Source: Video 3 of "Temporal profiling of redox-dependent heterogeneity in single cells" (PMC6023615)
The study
The authors use the redox-sensitive probe Grx1-roGFP2, flow cytometry and cell sorting to follow the oxidation state of individual budding yeast (Saccharomyces cerevisiae, BY4741 background) as cultures age, and they examine strains in which single candidate genes are deleted.

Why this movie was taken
It is one of four matching movies (wild type and the pnc1, hsp30 and dhh1 knockouts) filmed to compare growth and appearance. This one is the hsp30 knockout, lacking the plasma membrane heat shock protein Hsp30; its caption also says "wild type cells", apparently text repeated from Video 1. Cells were on Concanavalin A-coated slides in synthetic medium at 30°C, on a time-lapse confocal microscope. Single panel, grey, apparently transmitted light; no fluorescence colour is visible, so probe signal cannot be read here. One image every 5 min for 6 h, about 73 distinct images; the file repeats frames. No clock or scale bar is visible in the first and last frames.

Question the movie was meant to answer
How do cells without Hsp30 grow and divide over six hours, and what do their size, shape and internal texture look like?

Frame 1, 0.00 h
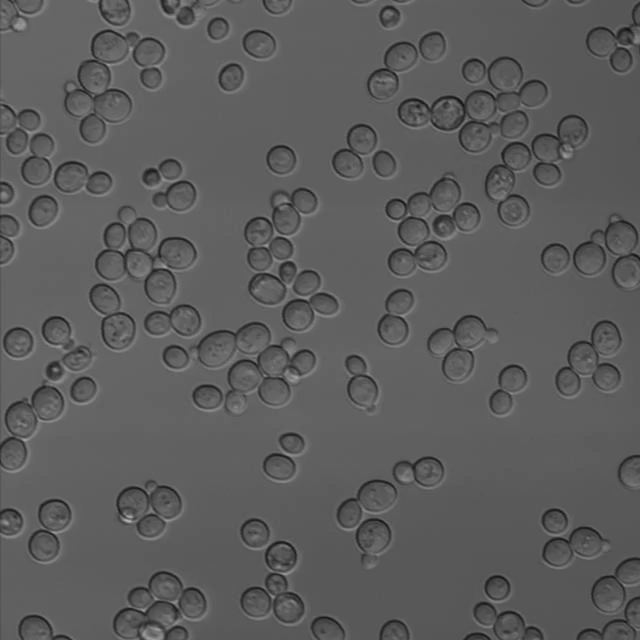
These are budding yeast lacking Hsp30, held by Concanavalin A binding the mannoproteins of their walls, so most daughters should stay near their mothers. In a normal cycle, a mother passing Start polarises Cdc42 and secretion to one site on her cortex. A bud grows there, receives a nucleus and organelles, and is cut off by a septum; the daughter, born smaller, usually grows before budding herself. From other work, Hsp30 is a stress-induced membrane protein that restrains the proton pump Pma1 and so limits ATP use under stress. Its loss might therefore matter little in fresh medium; the film tests whether growth, division or cell form suffers.

The population is already proliferating, and asynchronously: unbudded cells lie beside mothers carrying tiny new buds and others with larger ones, although some large pairs may be separated cells still touching. Most cells are smooth, round to oval and plump, with faint internal texture, probably from vacuoles and granules, since contrast here comes from refractive differences. A minority look different: a few are small, dark and dense, and several are coarsely granular. These may be stressed, aged or dying, but one frame cannot show viability, and redox state is not readable here.

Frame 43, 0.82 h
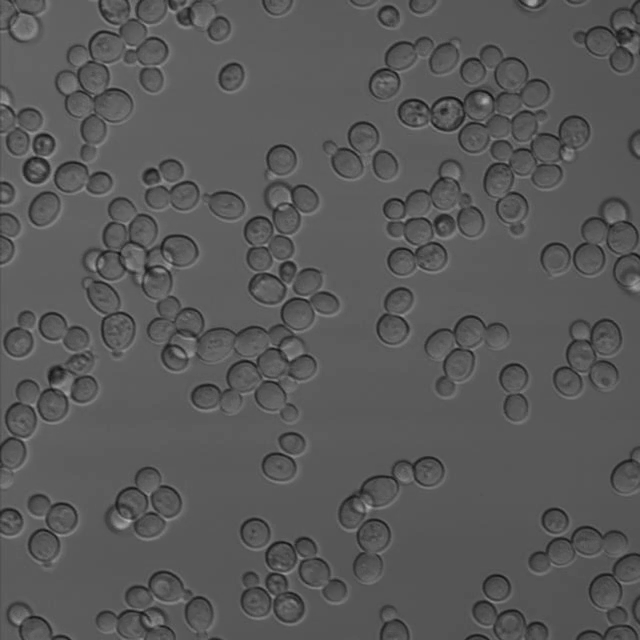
Most cells without Hsp30 are passing Start and budding at a brisk pace. Buds that were specks now approach daughter size, as on the right-hand cell of the central-right trio, and many unbudded cells have new ones. Mothers enlarge little once budded, as expected when polarised secretion sends new wall and membrane into the bud. Some buds grow over neighbours or out of focus, giving bright overlaps. Septation cannot be judged from outlines alone, and a few cells drift in or away.

Coarse granularity is a poorer sign of decline than I suggested: the granular cell below the left cluster has started a bud. The very granular pair at upper right and several small dark cells show no clear growth.

Two touching cells at the left edge, smooth until about 0.7 h, turned dark and grainy together. This is probably cytoplasmic collapse with loss of membrane integrity; their synchrony could mean a still-connected mother and daughter. Without wild type here, Hsp30 loss cannot be blamed.

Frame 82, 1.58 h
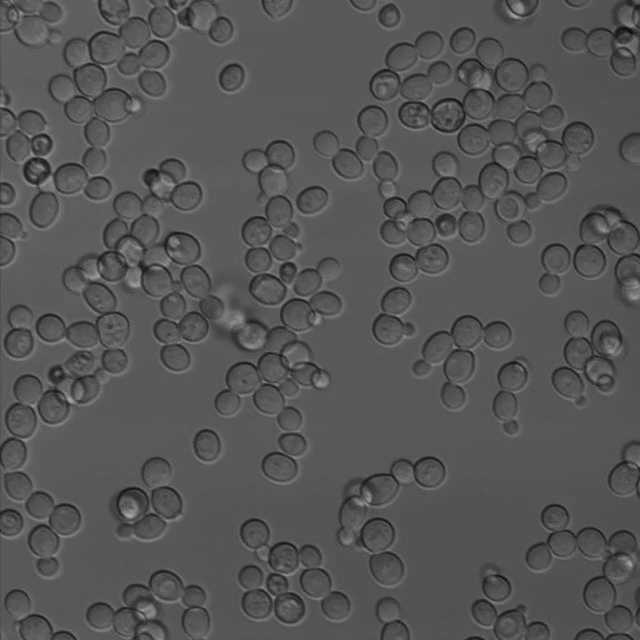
Growth continues without visible slowing: the smooth cells lacking Hsp30 have pushed most of their secretion into buds for another 45 min. The loose oval cell near the left cluster shows it best: her speck of a bud becomes much of a daughter's size while she enlarges little and turns about. The coarsely granular cell also enlarges her bud, so that texture is compatible with active growth. New buds start elsewhere, including on the lower cell of the pair right of centre.

Just below the central cluster, a larger cell left its smaller partner at about 1.3 h. The two had therefore finished septation, if they were mother and daughter; in yeast generally, daughter-secreted chitinase and glucanases then cut the septum. Within the last 10 min, the chain through that cluster broke and large cells shifted out of focus, probably detachment under crowding rather than lysis.

The collapsed left-edge pair neither recovers nor buds, supporting death. The granular upper-right pair and isolated small cells remain static, perhaps arrested.

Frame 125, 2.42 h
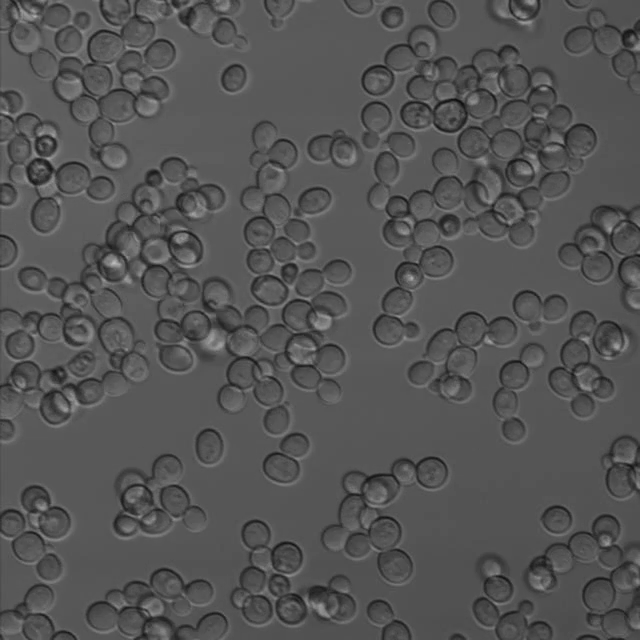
Cells without Hsp30 are still turning nutrients into daughters, and some are now starting another round. On the pair right of centre, the lower cell's bud has grown from a small knob to much of a daughter's size, while the upper cell has grown a substantial bud from a sliver. A small new bud also appears beside the large granular cell and her full-sized partner. It could belong to either, but fits reinitiation after division.

The pace is uneven. One mother left of that group has barely enlarged her small bud, and the isolated oval cell at upper centre remains unbudded despite its smooth, plump look. Smoothness therefore does not guarantee progress; these may be delayed or arrested.

The blurred cells beside the central cluster have settled back with intact outlines, supporting displacement over lysis. New daughters increasingly overlap their neighbours. The collapsed and granular pairs remain static, with no clear new collapse.

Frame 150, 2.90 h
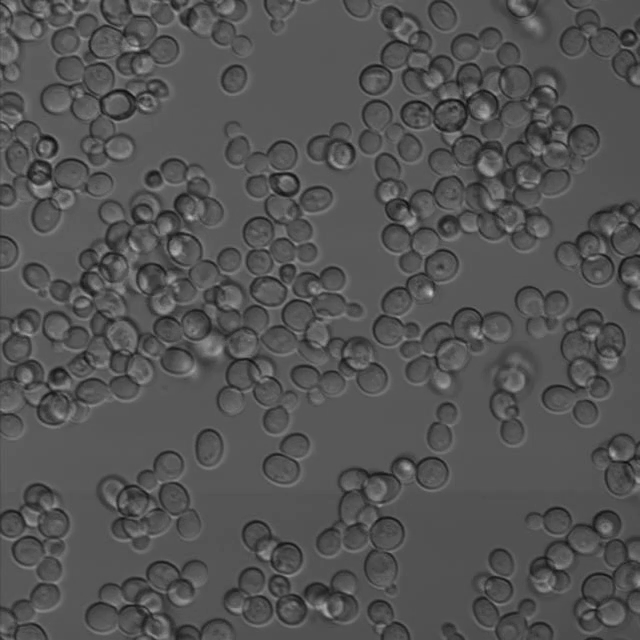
Cells lacking Hsp30 are still passing Start and building new walls quickly. The top cell of the central chain shows it best: she swings aside, shows a small bud by about 2.57 h, and within 20 min it is well over half her width. An elongated cell lower in that cluster does much the same, and fresh buds appear on previously unbudded cells near the lower and right edges. Such rapid bud growth argues against a general secretion or energy defect.

The outliers persist. The mother left of the right-central group still barely enlarges her bud, and the isolated upper-centre cell remains unbudded, strengthening the case for delay or arrest.

Between 2.50 and 2.57 h, a large oval cell in the upper-left cluster becomes dark-rimmed while the small cell against her side shrinks to a coarsely clumped body; the cells around them hold still. A joint change that lasts fits membrane failure in a mother and her attached bud, as at the left edge earlier. One cell in the central chain darkens in the same five minutes, but that chain shifts then, so collapse and a change of height are both possible. Elsewhere, crowded cells lift out of focus, probably as growth strains their hold on the coating.

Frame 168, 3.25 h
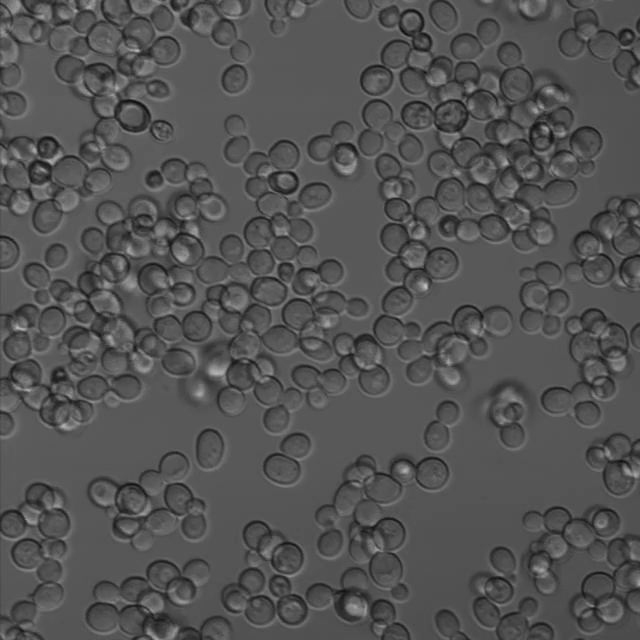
Cells lacking Hsp30 keep building daughters, with no visible slowing past three hours. The large cell at the base of the lower central chain takes a small bud to about half her own width in 20 min. A mother at the edge of the left cluster also enlarges her tiny bud, and a new bud appears in the lower-left group. This continued polarised growth implies that wall synthesis, secretion and energy supply remain sufficient.

Delay still looks cell-specific. The mother left of the right-central group barely changes her bud, while a bud nearby grows. The upper-centre cell remains unbudded; a neighbouring chain's small cell now touches her.

The grainy cell in the upper-left cluster comes slightly apart from its dark-rimmed neighbour, and neither recovers or buds. Having changed together, both were probably damaged; the neighbour's smooth outline need only mean that her wall is intact around altered contents. In the left cluster, a small cell becomes dark and crinkled by 3.19 h, possibly collapse, but overlap and tilting are alternatives.

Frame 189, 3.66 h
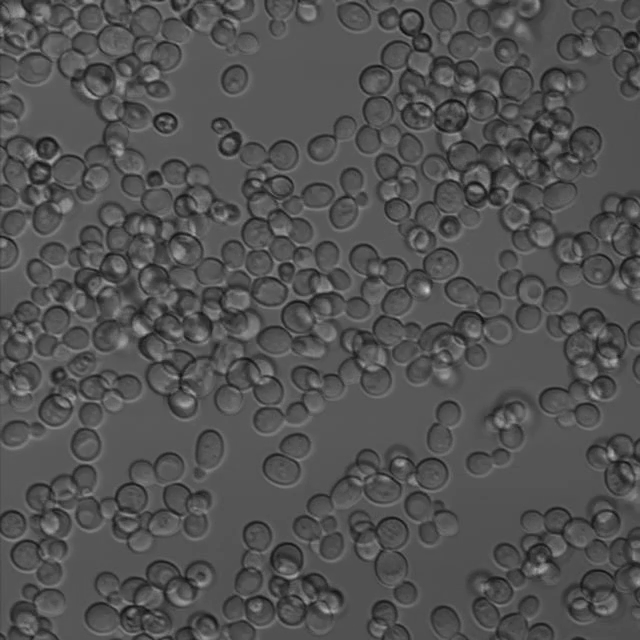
Most cells lacking Hsp30 keep investing in buds, but a few collapse abruptly. The bud at the base of the lower central chain grows to about two-thirds of its mother's width, and the large lone oval cell below the left cluster, unbudded until now, starts a bud. The upper-centre cell still does not.

In the chain below her, two joined, smooth cells turn small, dark and grainy together between 3.53 and 3.58 h. A similar shrunken pair appears in the left cluster by 3.39 h, and a dark-rimmed one lies among the upper-right cells by 3.53 h, though its origin is less clear. Shrinkage fits membrane failure: turgor is lost and the stretched wall recoils. Repeated paired collapse strengthens the case for cytoplasm shared by mother and bud, but does not implicate Hsp30.

The dark-rimmed cells of the upper-left cluster and the central chain fade abruptly, at 3.33–3.41 and 3.58–3.66 h, but neither regains a normal interior: each now shows an inner ring, and the first still adjoins its clumped small neighbour. A dead cell finally leaking its soluble contents would fade this way, though tilt or replacement by a neighbour is possible. Elsewhere, loose budded cells resettle in the gaps.

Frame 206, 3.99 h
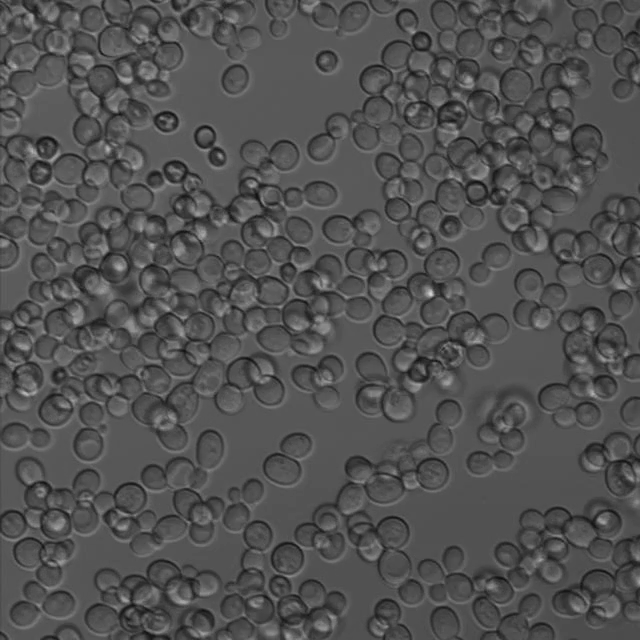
Cells lacking Hsp30 still grow polarised, while several others die. The lone oval cell below the left cluster enlarges her recent bud while barely growing herself; a smooth cell further left starts a new bud, and that cell's neighbour below pushes a small bud well toward daughter size. Secretion and wall building therefore remain effective near four hours. The upper-centre cell remains unbudded.

In the upper part of the left cluster, two touching cells that were smooth and full at 3.94 h are small, dark and, in one case, crinkled at 3.99 h. Such abrupt shrinkage fits membrane failure and loss of turgor. The larger cell of the granular upper-right pair, unbudded since the start, also shrinks and darkens by 3.75 h and stays so, which suggests that she was ailing rather than resting. Above the lower central chain, pale shredded bodies appear by 3.84 h where a raised cell had been, probably lysis. Two grainy cells also appear in the right-central group, though overlap leaves their origin uncertain.

The previously collapsed pair below the upper-centre cell swings round together, so the two remain joined by wall, consistent with an unseparated mother and bud but not proof of shared cytoplasm.

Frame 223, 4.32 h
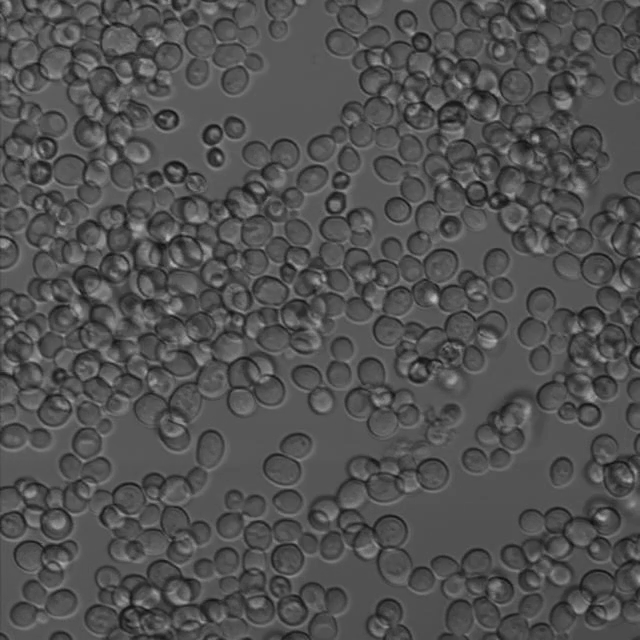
Cells without Hsp30 keep feeding growth into buds past four hours. The smooth budding cell left of the lone oval cell enlarges her speck of a bud to roughly half her own width while barely growing herself, and the lone cell's bud also lengthens. The smooth pair to their right starts no bud, so the pace remains uneven. The upper-centre cell shows no clear bud, but newly arrived cells now crowd her.

The dark pair that appears beside the central chain by 4.17 h probably drifted in already dead: it lies in previously open space, then moves and turns as a unit. Near the right edge, a touching pair looks smaller and dark-rimmed by 4.27 h, possibly another paired collapse.

Above the lower central chain, two joined smooth cells give way between 4.08 and 4.17 h to smaller, pale, crumpled bodies with shreds around them. The remains lie exactly where the pair lay, in the same arrangement, and do not move afterwards, so both cells probably lysed together and left emptied walls; drifting debris would hardly keep their pose. Similar remains already lay beside them, so rupture is recurring locally.

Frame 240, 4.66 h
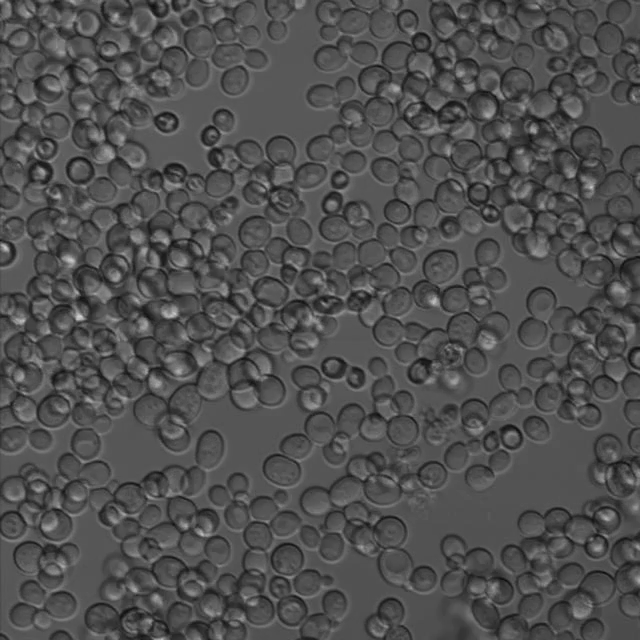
Collapse now claims more cells lacking Hsp30, while most survivors keep growing. In the upper part of the left cluster, a large, smooth oval cell shrinks between 4.32 and 4.42 h to a dark-rimmed disc about three-quarters as wide and stays that way. In the same interval the small smooth cell touching her lower side is replaced by a crumpled, grainy body, while a paler neighbour stays smooth. This again looks like a mother and small daughter failing together. A left-edge cell shrinks similarly by 4.60 h, though any partner would lie out of view.

Paired loss recurs elsewhere: two touching smooth cells just right of the left cluster's lower edge are apparently replaced by a small, dark pair by 4.54 h, and two crinkled cells appear above them by 4.60 h. Persistent shrinkage favours membrane failure and turgor loss over defocus. The trigger is unknown; accumulated light stress or local conditions are possible, and Hsp30 loss cannot be singled out.

Polarised growth persists: in the upper-left group, a small bud on an outer cell swells well toward daughter size, so the stress is not stopping every cell.

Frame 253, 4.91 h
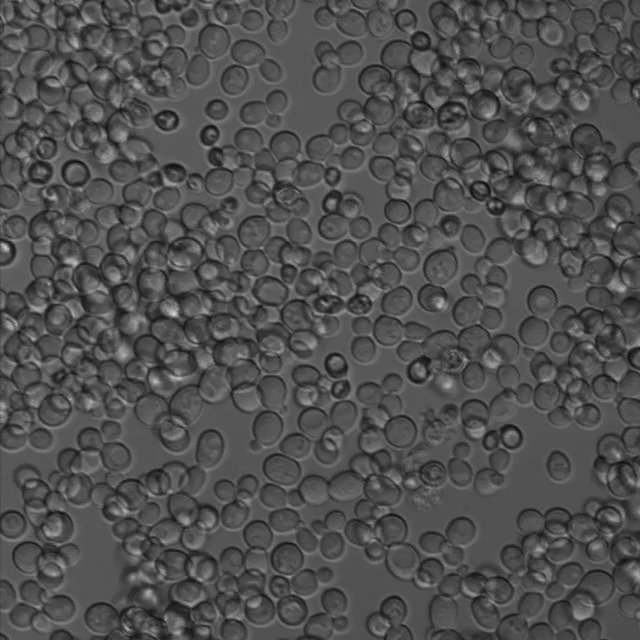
Cells lacking Hsp30 are still building daughters, but the layer is increasingly rearranged as families lose their hold on the slide. Near the lower centre, a mother enlarges a small bud while changing little herself, so polarised secretion continues close to five hours.

At upper centre, two joined smooth cells slide across the gap together between 4.66 and 4.83 h. By 4.91 h a small third body lies against them, either a new bud or one turned into view. Their joint travel suggests shared wall outlasts adhesion to Concanavalin A. Daughters probably anchor poorly when they grow over neighbours, without reaching the coating. Other budded cells resettle in gaps, including below the left cluster, so local cell number is no guide to division rate.

The dark pair beside the central chain turns together but does not recover. I see no convincing new collapse, so death appears episodic rather than a steadily spreading failure.

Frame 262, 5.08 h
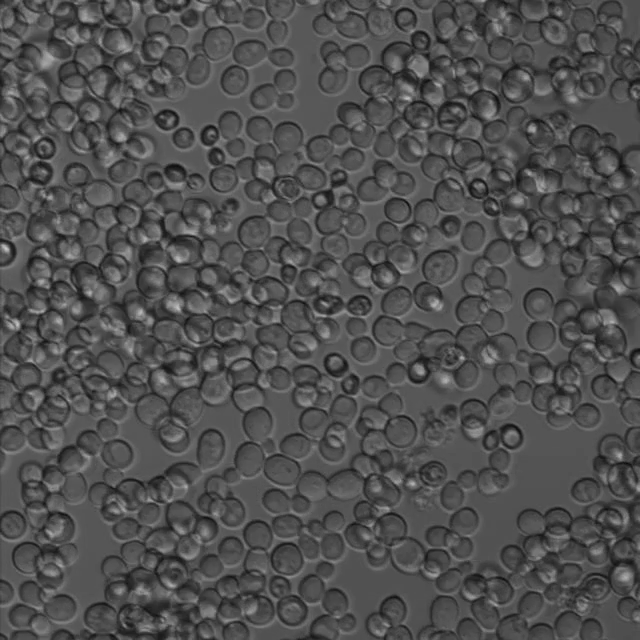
The clearest change is probable lysis among the cells lacking Hsp30. In the lower-right group, a large, smooth oval cell and the paler cell overlapping her edge both change between 4.91 and 5.00 h: she shrinks to about three-quarters of her width and becomes crumpled and ringed, and her partner becomes grainy. Both stay where they were, so membrane failure that empties joined cells within persistent walls explains this better than drifting debris.

In the upper part of the left cluster, the large dark-rimmed disc becomes paler, grainier and apparently smaller by 5.08 h, while the dark cell beside it keeps its contrast. A dying cell leaking soluble contents would lose refractive index this way, but a slight tilt or change of height is possible.

Other cells mainly change place. The lone oval cell near the right has left her site by 5.03 h, and a mother below the left cluster slides away with her small bud still attached. The upper-centre family turns together, its small third body still attached, which favours a bud. At lower centre, a mother's young bud swells slightly further, so polarised growth is not exhausted.

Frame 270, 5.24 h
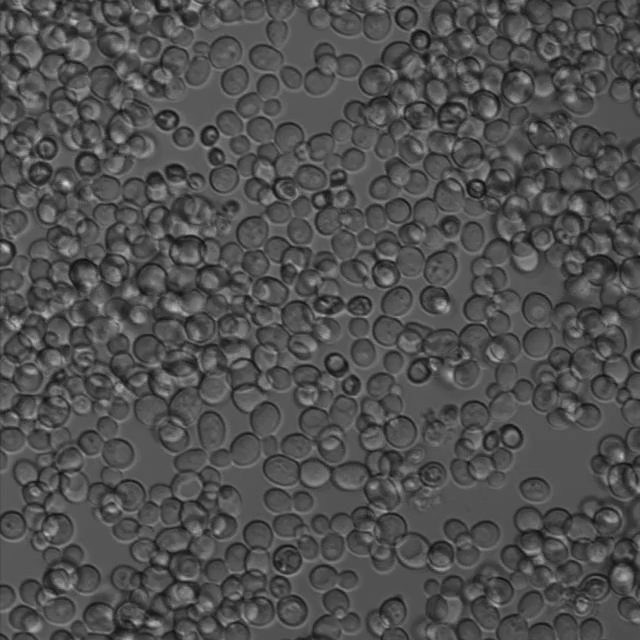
Another cell lacking Hsp30 probably dies, this time without an obvious partner. In the lower-centre group, a large, round, finely textured cell keeps her appearance through 5.16 h. By 5.24 h she is clearly smaller and dark-rimmed, with coarse dark clumps inside, while the cells around her look unchanged. Shrinkage with clumped contents fits membrane failure and loss of turgor, as in the earlier collapses, although a single image cannot rule out a change of height.

I should soften my leakage reading: what appears to be the same disc in the upper left cluster has a strong dark rim again by 5.24 h, so its earlier fading probably reflected tilt or height.

Most other changes are movement. Two joined large cells at lower centre shift together, and a mother and her smaller partner nearby turn as a unit, again showing wall links outlasting grip on the coating. An oval cell drifts into the right-hand gap. The long-collapsed cells show no recovery. Growth is small over ten minutes, but that smaller partner, a mere nub at 4.66 h, is now about three-quarters of her mother's width.

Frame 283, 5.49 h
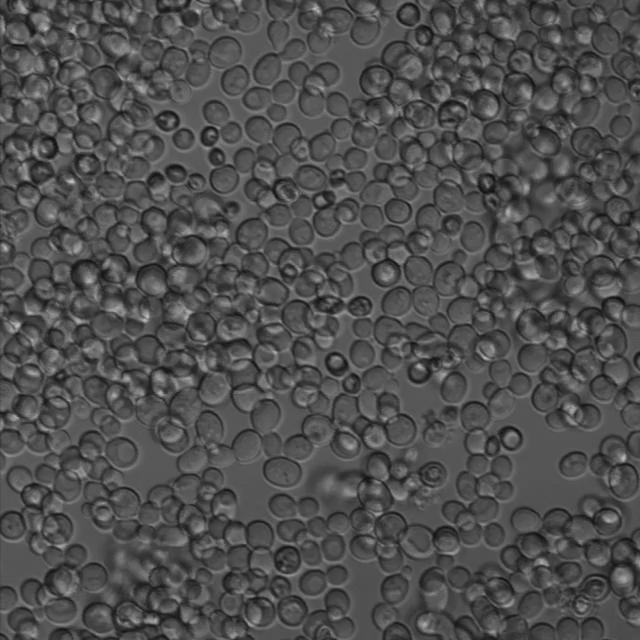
Cells lacking Hsp30 now mostly change neighbours and height, as a crowded layer held by uneven wall contacts rearranges. At lower centre, the two joined large cells leave the plane by 5.38 h, with blurred cells at their site, while the large cell beside them stays put. This fits detachment and tilting, not lysis. Similar blurring develops in the upper-right crowd and, by 5.49 h, among the lower-left cells. The lone oval cell at right keeps sliding, and cells crowd into the gap above her.

The lower-centre cell that darkened at 5.24 h stays dark and clumped, strengthening the case for death. Crumpled, grainy material also appears beside the dark-rimmed cell in the right-central group; whether it collapsed there or drifted in is unclear.

To the upper right of that group, a textured cell with a smaller body at her edge occupies a gap by 5.33 h. They seem to have moved in together, and the smaller body barely grows by 5.49 h, so it is no evidence of new budding. Growth shows better at lower centre, where the mother beside the clumped cell now carries a bud nearly her own size.

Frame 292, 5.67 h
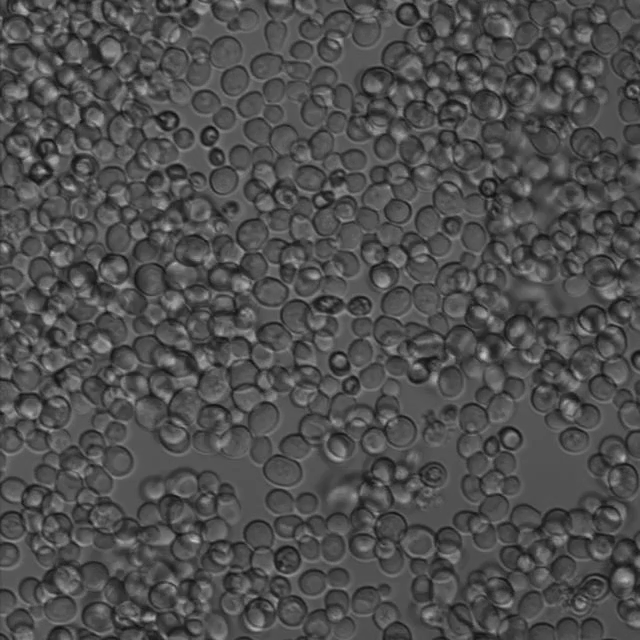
Cells lacking Hsp30 remain turgid and mostly smooth while weakly held families rearrange; ten minutes is too short to judge growth. In the lower-left group, cells lift out of focus and others gather into a tighter, overlapping heap by 5.67 h, widening the gap between it and the left cluster. Crowding probably overcomes wall grip on the coating, though fluid drift could contribute. The lone oval cell at right also shifts farther into her gap.

Near the bottom, a mother appears to move sideways with her tiny bud still attached, consistent with an intact neck but showing no measurable bud growth.

Grainy fragments show at the upper-right edge of the left cluster by 5.61 h, where a blurred large cell had been. They may come from a lysed cell, but her departure could simply have uncovered older debris. The lower-centre cell that darkened at 5.24 h remains clumped, and the isolated dark cells do not recover, further supporting irreversible damage.

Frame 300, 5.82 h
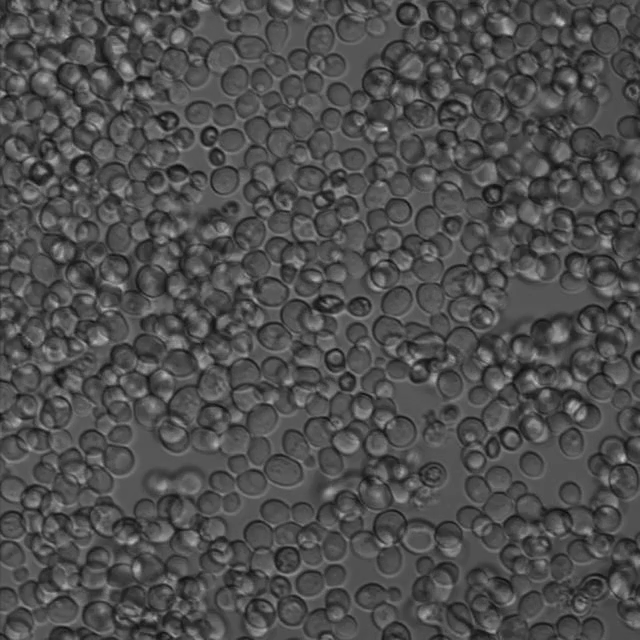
Cells lacking Hsp30 mainly detach, tilt and resettle over these ten minutes, which are too short to judge growth. In the right-hand crowd, the blurred cells leave by 5.75 h and open a clear gap, while the cells along its lower edge stack more tightly. Smooth, intact cells then occupy the formerly open space at lower right. In the lower-left group the overlapping heap loosens: two of its cells remain out of focus while a smooth pair lies beside it. The cells keep their full outlines throughout, so this fits weak wall grip on the coating, perhaps helped by fluid drift, rather than lysis.

The dark pair beside the central chain shifts as a unit, still joined by wall, and the lower-centre clumped cell does not recover. Grainy material becomes clearer at the left edge, either a lysed cell or uncovered debris. I see no convincing new collapse, so death still looks episodic. Near the bottom, a mother carries a small bud that looks slightly larger, but crowding makes her identity uncertain.

